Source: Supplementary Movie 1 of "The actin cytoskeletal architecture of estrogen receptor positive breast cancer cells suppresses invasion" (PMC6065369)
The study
The authors ask how estrogen and its receptor (ER) affect the actin cytoskeleton, edge movement and invasion of ER-positive human breast cancer cells, using cultured cells, mouse xenografts and patient tumour samples.

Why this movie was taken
It compares the live cell edge of MCF7 breast cancer cells when ER activity is raised or blocked. Imaging is label-free differential interference contrast (DIC, 60x objective), so grey levels show relief and no fluorescent marker is present. Five panels, left to right: WM + vehicle, WM + estrogen (estradiol, 10 nM), RM + vehicle, RM + tamoxifen (1 µM), RM + fulvestrant (100 nM). WM is "white media" (no phenol red, charcoal-stripped serum, i.e. hormone-starved); RM is "red media" (regular serum, phenol red). Tamoxifen and fulvestrant are the ER inhibitors. Each treatment is compared with the vehicle in its own medium. Cells were imaged 72 h after plating, at 1 frame/s for about 45 min; a clock in minutes is at top right. Scale bar 10 µm. The first and last frames shown are darkened.

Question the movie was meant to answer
Does changing ER activity alter the movement of the cell edge, and if so, how?

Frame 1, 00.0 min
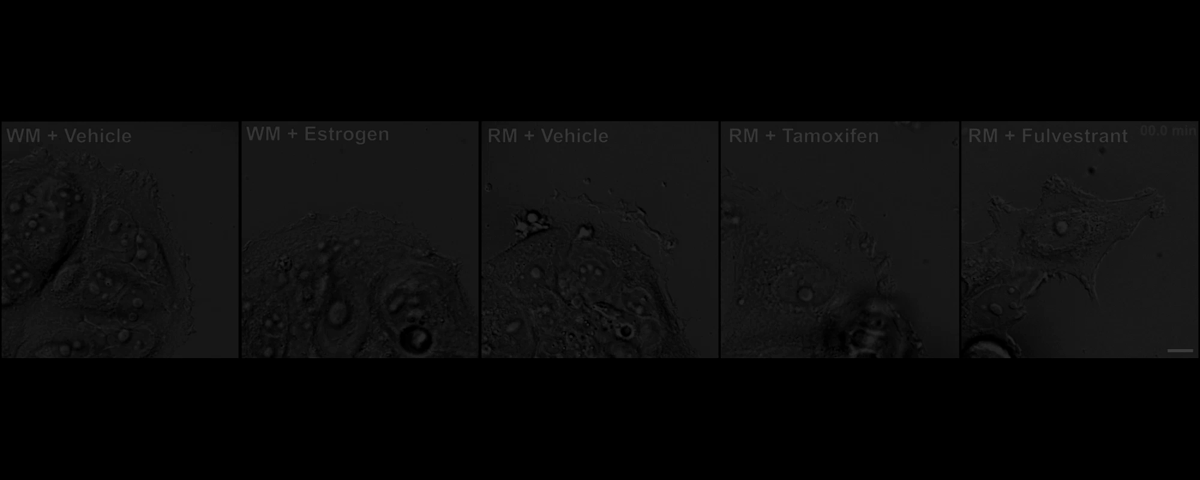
These are MCF7 cells, epithelial breast cancer cells that grow as cohesive islands and depend on estrogen receptor (ER), a ligand-activated transcription factor. At a free edge, actin polymerising through branched Arp2/3 networks typically pushes out a thin lamellipodium, while adhesions anchor it and myosin pulls it back; poorly anchored protrusions lift as ruffles. After 72 h in culture, slow ER-dependent changes in gene expression could reset that balance. The experiment tests this by adding estradiol to hormone-starved cells, or by blocking ER in regular serum with tamoxifen, or with fulvestrant, which also drives ER degradation.

At the start, the cells in both white-media conditions and in the red-media vehicle sit in groups, with nuclei and prominent nucleoli behind their free margins. The red-media vehicle cells already spread a thin lamella ending in a folded rim, so ruffling does not require an inhibitor, and the tamoxifen-treated cell spreads a broad, flat lamella with a ragged rim. The fulvestrant-treated cell is more angular: concave edges span pointed corners, three of which carry small ruffles, while a fourth is drawn into a bare tapering process. Such arcs usually mean contractile tension between adhesions, so the process may be a retracting tail rather than a new protrusion. One frame gives shape, not motion, and the fulvestrant cell's fewer neighbours could also contribute to its shape.

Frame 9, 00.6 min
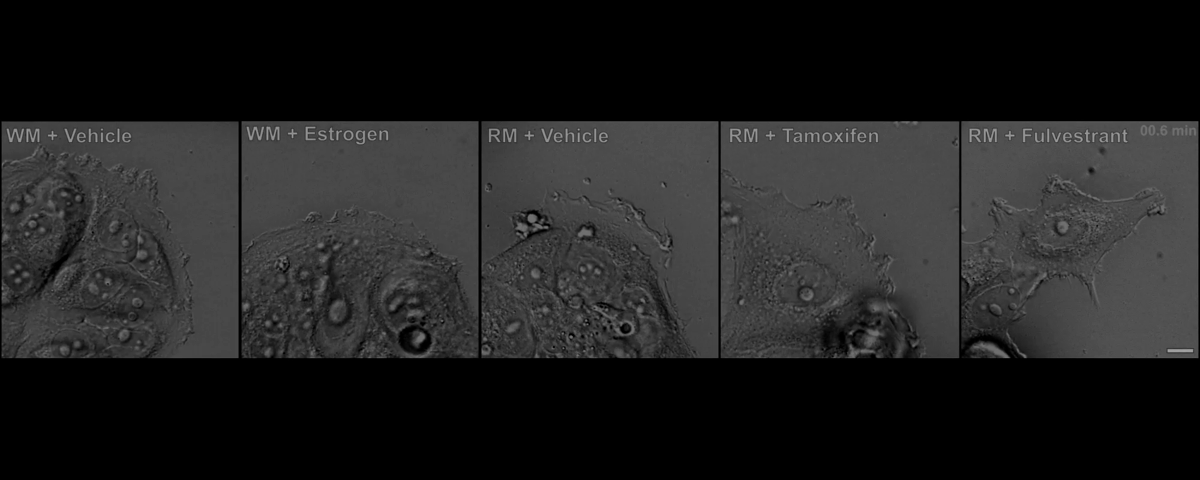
Over these 36 seconds the cells remodel their edges only locally, and no margin clearly advances or withdraws. That fits actin polymerisation, which can reshape a ruffle in seconds, whereas net movement of an edge takes minutes. In the fulvestrant cell, the ruffle at the far corner refolds, and the concave edge next to the tapering process becomes slightly uneven, with small bumps near the base. The process itself keeps its length and its tip stays put, so it is probably still anchored by adhesion; my earlier idea of a retracting tail gets no support yet.

The red-media vehicle cells reshape the folded rim of their lamella and the flap at its side, so control cells ruffle as readily as treated ones over this interval. The tamoxifen cell keeps its wide lamella and ragged rim. The starved vehicle cells carry a row of small ruffles along one shoulder of the island, while the estradiol margin bears only a few low folds. That is a difference in what the edges carry, but the image is still too dim to compare their motion, so an ER effect cannot be judged yet.

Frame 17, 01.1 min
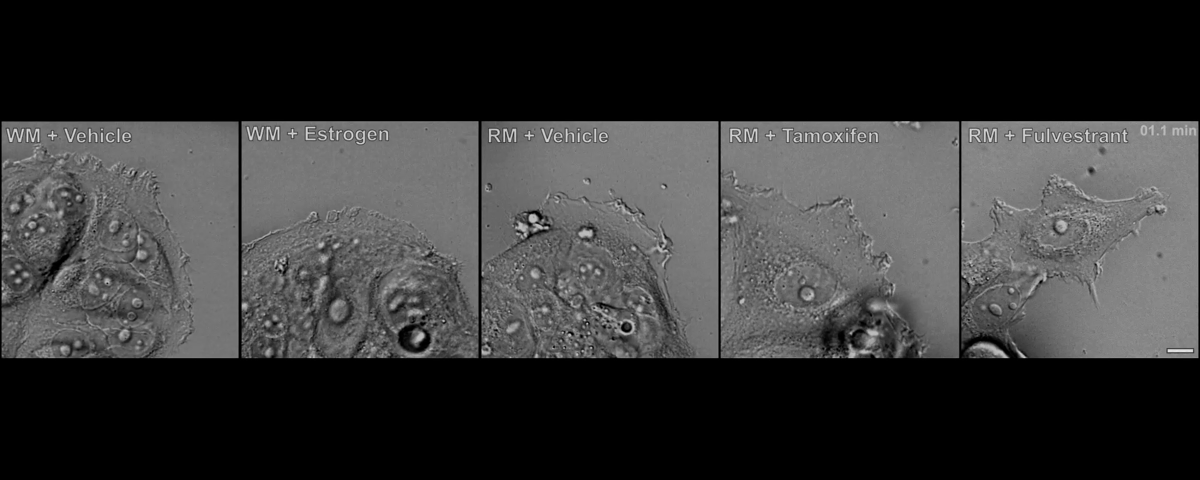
The fulvestrant cell now starts new protrusions along the concave edge that I first read as a smooth contractile arc, so that edge is also able to protrude. Next to the base of the tapering process, the faint bumps seen at 0.6 min become a small flap within about 12 s. By 1.1 min the flap is a thick, folded ruffle reaching a couple of micrometres beyond the old edge, and short pointed projections have grown further along the same margin. This speed fits local actin polymerisation, probably branched Arp2/3 growth. The folding suggests that the flap has lifted because few adhesions hold it down, though DIC shows neither actin nor adhesions. The ruffle at the far corner keeps refolding, while the process still holds its length.

The other cells are not idle. The red-media vehicle cells change their rim more than any other condition here, as the side flap opens into spiky folds, and the starved vehicle cells rework their row of shoulder ruffles; the tamoxifen rim refolds and the estradiol margin changes least. None of these rims clearly advances. One cell over 30 s cannot attribute the fulvestrant activity to ER loss.

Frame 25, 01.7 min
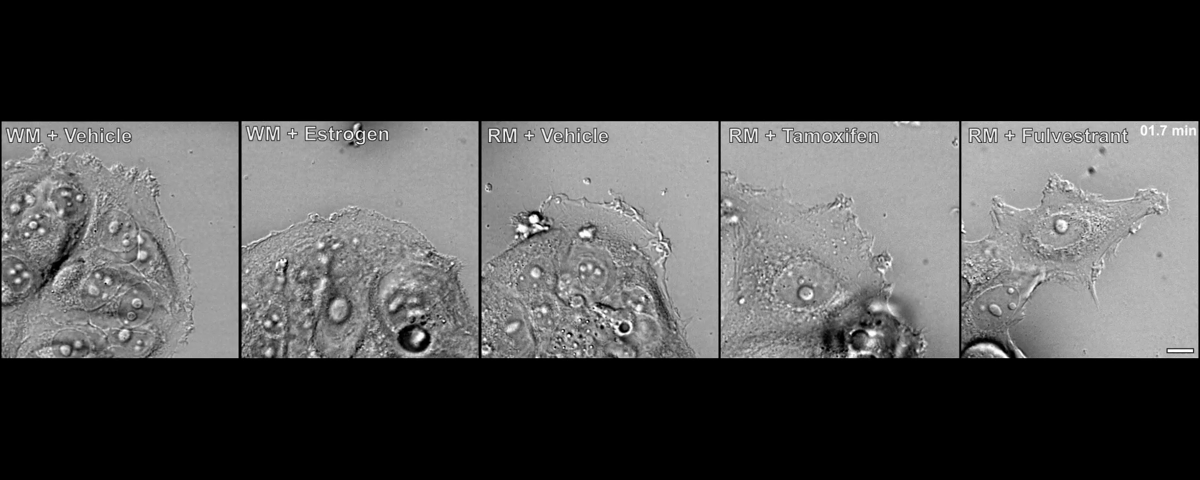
The fulvestrant cell now protrudes on both sides of its tapering process. Along the arc between the process and the neighbouring cell, a thin sheet fringed with fine spikes grows out roughly 4 µm between about 1.1 and 1.7 min, across a gap that had been a bare concave edge. On the other side, the flap beside the process widens until about 1.4 min, then its lower part draws in and crumples against the cell edge by 1.7 min, while farther along one pointed projection compacts into a thick fold and its neighbour lengthens into a narrow flap. One margin is thus extending as the next folds back. Actin probably keeps pushing membrane out, and where anchorage is weak retrograde flow and myosin pull it back, although DIC shows none of these directly.

At the far corner, a thin sheet with a sharp rim now spans the front of the ruffle, only slightly beyond the corner's earlier limit, so new protrusion can begin while the older fold persists behind it. The process remains fixed, consistent with anchorage.

The tamoxifen cell's rim gathers into thicker knots without clear net advance. The red-media vehicle's side flap and the starved vehicle's shoulder keep ruffling, and the estradiol margin changes least. Single cells cannot establish an ER effect.

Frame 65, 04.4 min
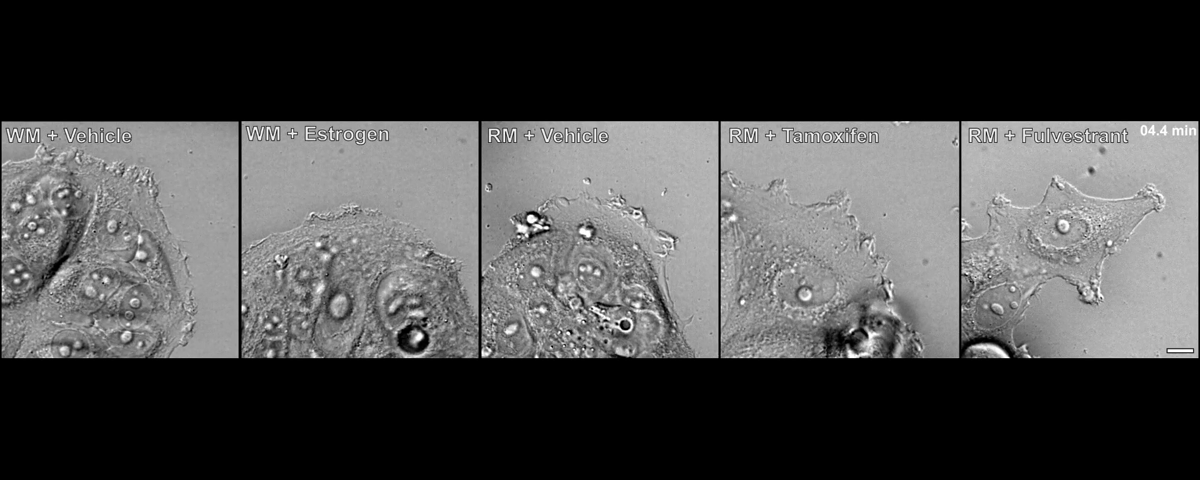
The fulvestrant cell now turns its tapering process into a broad, ruffling corner, so local protrusion has changed the cell's outline. The sheet that grew along the arc beside the neighbouring cell thickens into a ruffle by about 2.2 min, and its end then sweeps along the arc toward the process. It reaches the tip by about 3.1 min, meets the flap on the opposite flank by 3.6 min, and the two pack into one knotted cap by 4.4 min. The tip itself hardly advances, so the spreading is sideways. Branched actin growth that converges on an anchored tip would explain this, although DIC shows neither actin nor adhesions. This argues further against my early idea of a retracting tail.

Behind the sweeping ruffle, the arc toward the neighbouring cell smooths again. The far corner builds a thick, curved cap, the top corner's ruffle shrinks to a small fold, and the flaps on the margin between the far corner and the process have largely been taken back in, so activity is moving between sites.

The red-media vehicle and tamoxifen cells keep refolding their rims, the starved vehicle's shoulder ruffles stay busy, and the estradiol cells show small ruffles. None of these margins clearly advances, so an ER effect remains unproven.

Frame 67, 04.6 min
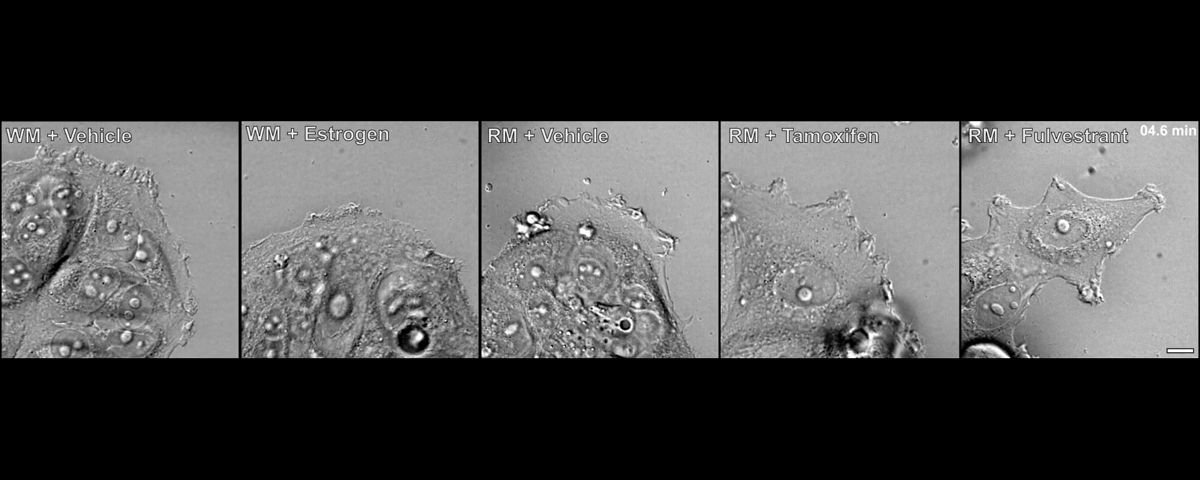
The cells keep reworking their edges without moving them, as expected over about 12 seconds. In the fulvestrant cell, the ruffle on the widened former process refolds into a slightly rounder, more compact cap, while its outer limit and the smooth concave edge toward the neighbouring cell stay in place. The corner therefore holds its shape while the membrane on top of it turns over. That would fit continuing actin assembly at a corner still held by adhesions, with tension probably keeping the neighbouring arc taut, though DIC shows none of these directly. On the margin leading to the far corner, a low fold starts beside a small rounded body.

The red-media vehicle cells reshape the folded flaps on their rim, and the starved vehicle cells change their shoulder ruffles by about as much, so quick refolding is special neither to ER inhibition nor to serum. The estradiol margin changes least. Any ER effect would have to appear in how far, how fast and how long edges protrude, which this interval is too short to show.

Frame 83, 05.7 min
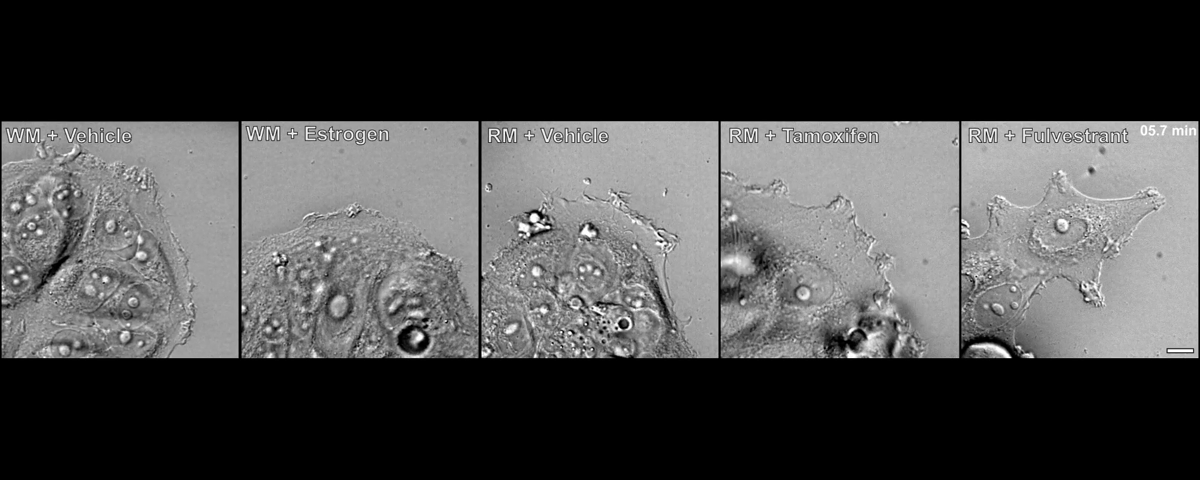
The fulvestrant cell raises a new fold in the middle of the arc between its far corner and the former process. The low fold seen at 4.6 min becomes a thick, bright-sided ruffle by about 5.1 min, then leans back over the cell and breaks into a star of small ridges by 5.7 min, with no outward gain. New membrane made at a poorly anchored stretch and then carried inward by retrograde flow would explain this, though DIC shows neither. At the top corner, short spikes lengthen at about 5.0 min and then gather into a blunt new ruffle, while the arc between this corner and the next stays smooth. The cap on the former process loosens into a rougher, slightly longer fold, and the corners hold.

The red-media vehicle cells' separate rim flaps lengthen and partly join into a near-continuous fold along the front of the lamella. The rim stays near its old limit, so this is probably membrane lifting and folding rather than spreading. Vehicle cells are therefore strongly ruffling too, and ruffling alone cannot mark ER loss.

The tamoxifen cell reshapes its rim knots without clear advance; the dark-and-bright patch near its nucleus is out-of-focus material drifting past. The starved vehicle cells' shoulder ruffles thicken, while the estradiol margin carries one short, low fold.

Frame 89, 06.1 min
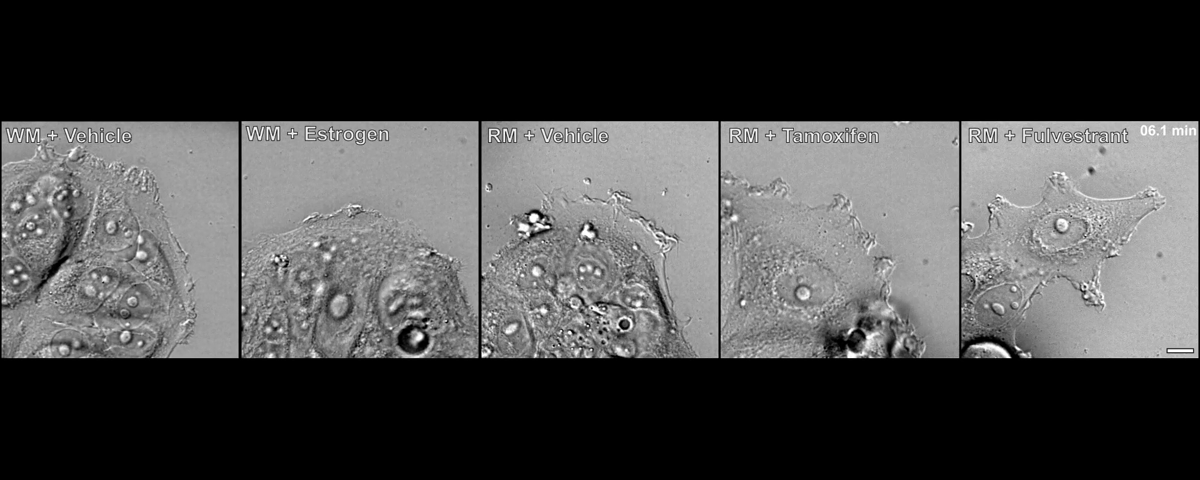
The tamoxifen cell renews its rim between points that stay put. Along the stretch between two ruffle knots, a thin sheet bows out about a micrometre beyond the old edge within roughly 20 seconds, leaving a line behind it that is probably the former margin or a fold. The knots on either side keep their places, and the next knot along the rim compacts into a rounder, thicker fold. Actin assembly pushing out membrane between better-anchored sites would explain this, with poorly attached membrane folding back, though DIC shows neither actin nor adhesions. The floating body that crosses this rim hides it only briefly and does not visibly displace the cell.

In the red-media vehicle cells, a gap opens near one end of the almost continuous fold, so its joining was transient, as expected for cycling ruffles. The fulvestrant cell keeps its corners while the top corner's ruffle broadens and the mid-arc fold shrinks back. The starved vehicle's shoulder ruffles refold too, and the estradiol margin changes least. Both inhibitor-treated cells now show local protrusion beside persistent points, but an ER effect remains unproven.

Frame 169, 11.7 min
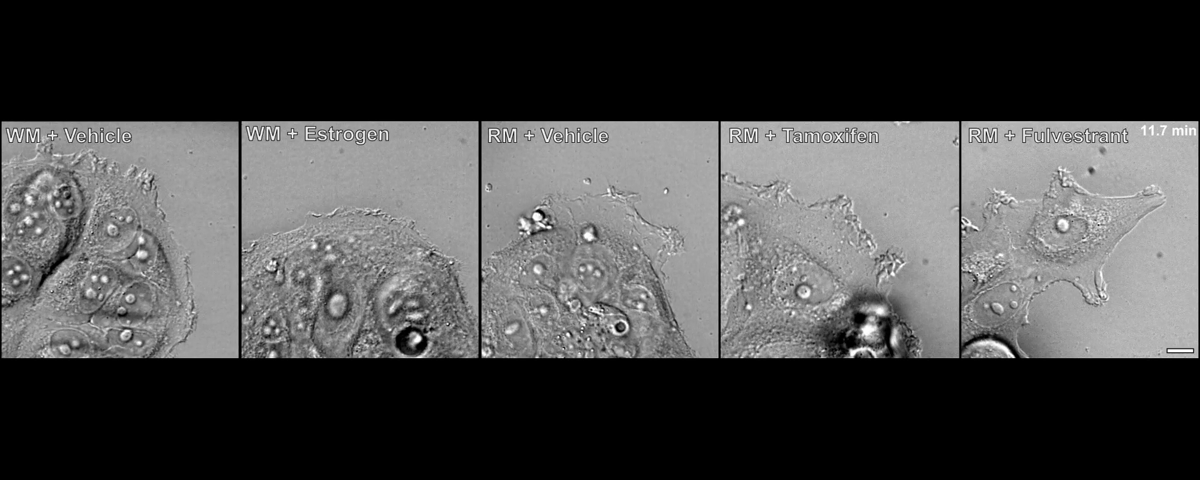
The tamoxifen cell builds, joins and collapses large folds at one stretch of rim, and there the edge gains ground. Two neighbouring ruffle knots merge by about 8 min into a long folded sheet, which gathers by 9.7 min and regrows as one frilled ruffle whose outer limit ends about 5 µm beyond its 6.1 min position. The rim just beside it becomes thin, smooth and slightly drawn in, while the next knot keeps its place. This suggests strong actin-driven protrusion with poor anchorage, and tension in the adjoining edge, though DIC shows neither.

The fulvestrant cell moves its activity from one side to the other. Its far corner sheds its ruffles into a smooth point, the margin below becomes a taut arc, and the widened process narrows again, but the top corner and the corner nearest the neighbours build larger ruffles over the same minutes.

In the red-media vehicle cells a piece of the thick front fold leaves the rim at about 8.9 min and travels a few micrometres inward over the lamella before fading by about 11 min, the backward path expected of a ruffle carried by retrograde flow. The estradiol cells' short ruffle gives way to a longer, thin one along the margin. These remain single cells.

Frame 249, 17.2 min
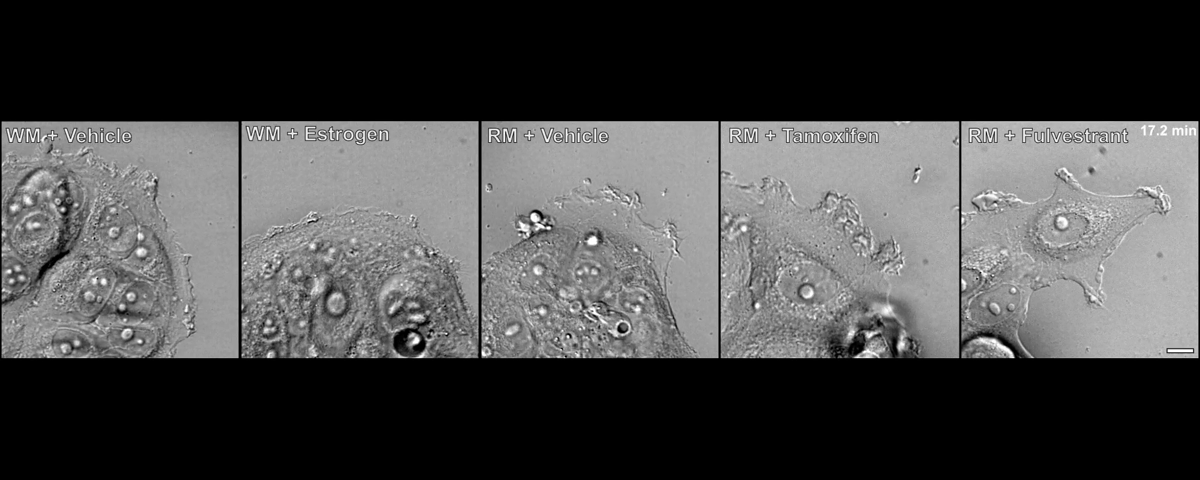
The tamoxifen cell keeps cycling membrane at its rim around a persistent ruffle knot, without carrying the whole edge outward. Beside the knot, the rim thins to a narrow line by 12.5 min, then rebuilds from about 13.5 min into a thick folded band whose limit ends about 2 µm farther out. On the knot's other side, a flap appears by 14.4 min, crumples by 15.3 min and is gone by 16.4 min, leaving a smooth edge. Actin assembly probably restarts at neighbouring sites while weak anchorage lets the new membrane fold back; DIC shows neither.

The fulvestrant cell's far side was only pausing. On the arc below the far corner, a thin fan of membrane opens by 13.6 min, curls into a single pointed flap by 14.4 to 15.3 min and is drawn back by 15.8 min. The corner itself then spreads a thin sheet at about 15.3 min and carries a thick ruffle cap from 16.4 min. The corner nearest the neighbours builds a bulky ruffle, while the former process stays narrow.

The red-media vehicle cells regrow a folded front as their side flap narrows, so they cycle too. In the estradiol cells a margin that had been smooth starts shallow ruffles at about 14 min and creeps out about 2 µm. Inhibitor-treated ruffles look bulkier, but net advance does not yet separate the treatments.

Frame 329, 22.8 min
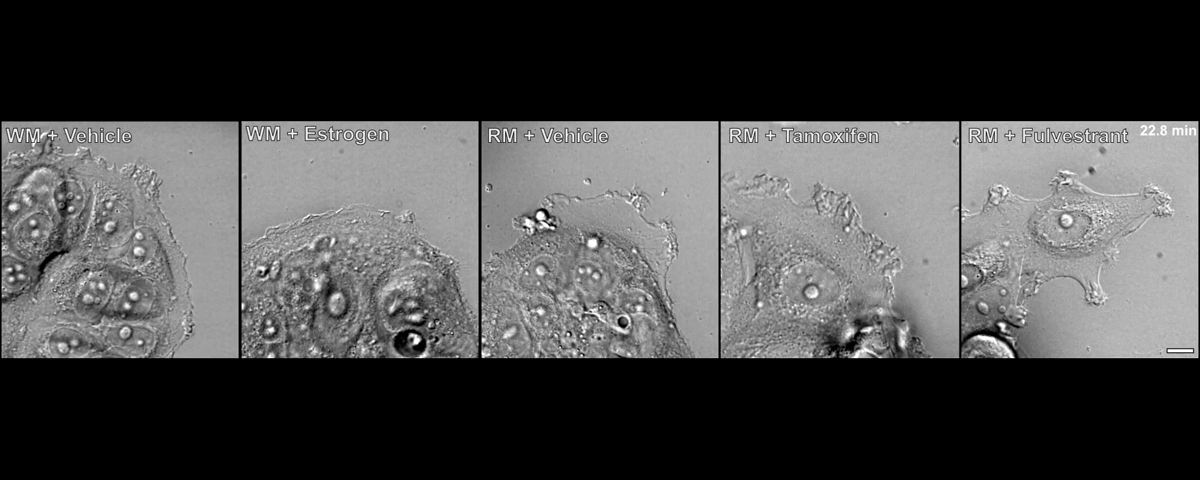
The fulvestrant cell and its neighbour start protruding where their margins meet, an edge that had been smooth. By 19.2 min a thin sheet fills part of the notch between them. By 20.0 min it is a flap fringed with short spikes, and a second flap appears on the neighbour's margin. Both are spiky by 20.8 min, then crumple into compact ruffles by 22.8 min. Branched actin growth probably drives the sheets, with small bundles making the spikes, before poor anchorage lets them fold back; DIC shows neither. A straight line lengthens across the contact toward the second ruffle, perhaps an overlapping cell edge or a fold under tension. So protrusion in this condition is not confined to one cell, although neighbours are not independent samples.

The tamoxifen cell's knots break up and regroup along the rim without the whole edge advancing. The red-media vehicle's front fold thins to a narrow line, while the white-media vehicle cell thickens a shoulder ruffle and the estrogen margin stays shallow. Ruffling thus occurs without ER inhibitors in both media.

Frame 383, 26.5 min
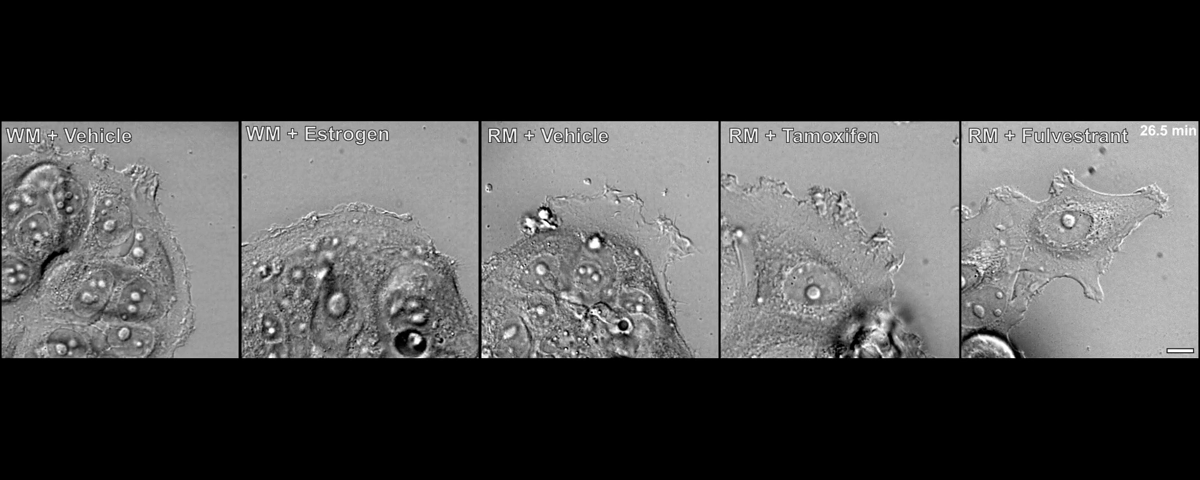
The fulvestrant cells quiet along much of their margin, showing that the protrusion where they meet was short-lived. The ruffles in that notch first bulk up and lean together across the contact until about 25 min, then flatten within about a minute, leaving a smoother margin by 26.5 min. The far corner and the former process lose their thick caps but keep their points, while the top corner and the corner nearest the neighbours still ruffle. Protrusive actin assembly has probably dropped at some sites while adhesions still hold the corners, though DIC shows neither.

The tamoxifen cell moves part of its rim outward. One compact knot spreads into a longer frilled band, and along the middle of the rim the outer limit steps out about 4 µm after 24 min as new ruffles form in front of the old line. Here protrusion outlasts each fold, which implies that some of the new membrane becomes anchored.

The red-media vehicle cells cycle too. Beside the attached debris, a rounded bulge of the front flattens by 24.0 min. At the side flap a thin, pointed sheet spreads from about 25.3 min and its rim curls into a thick fold by 26.5 min. The estradiol margin gathers a longer, shallow fold. Single-cell timing cannot yet separate the treatments.

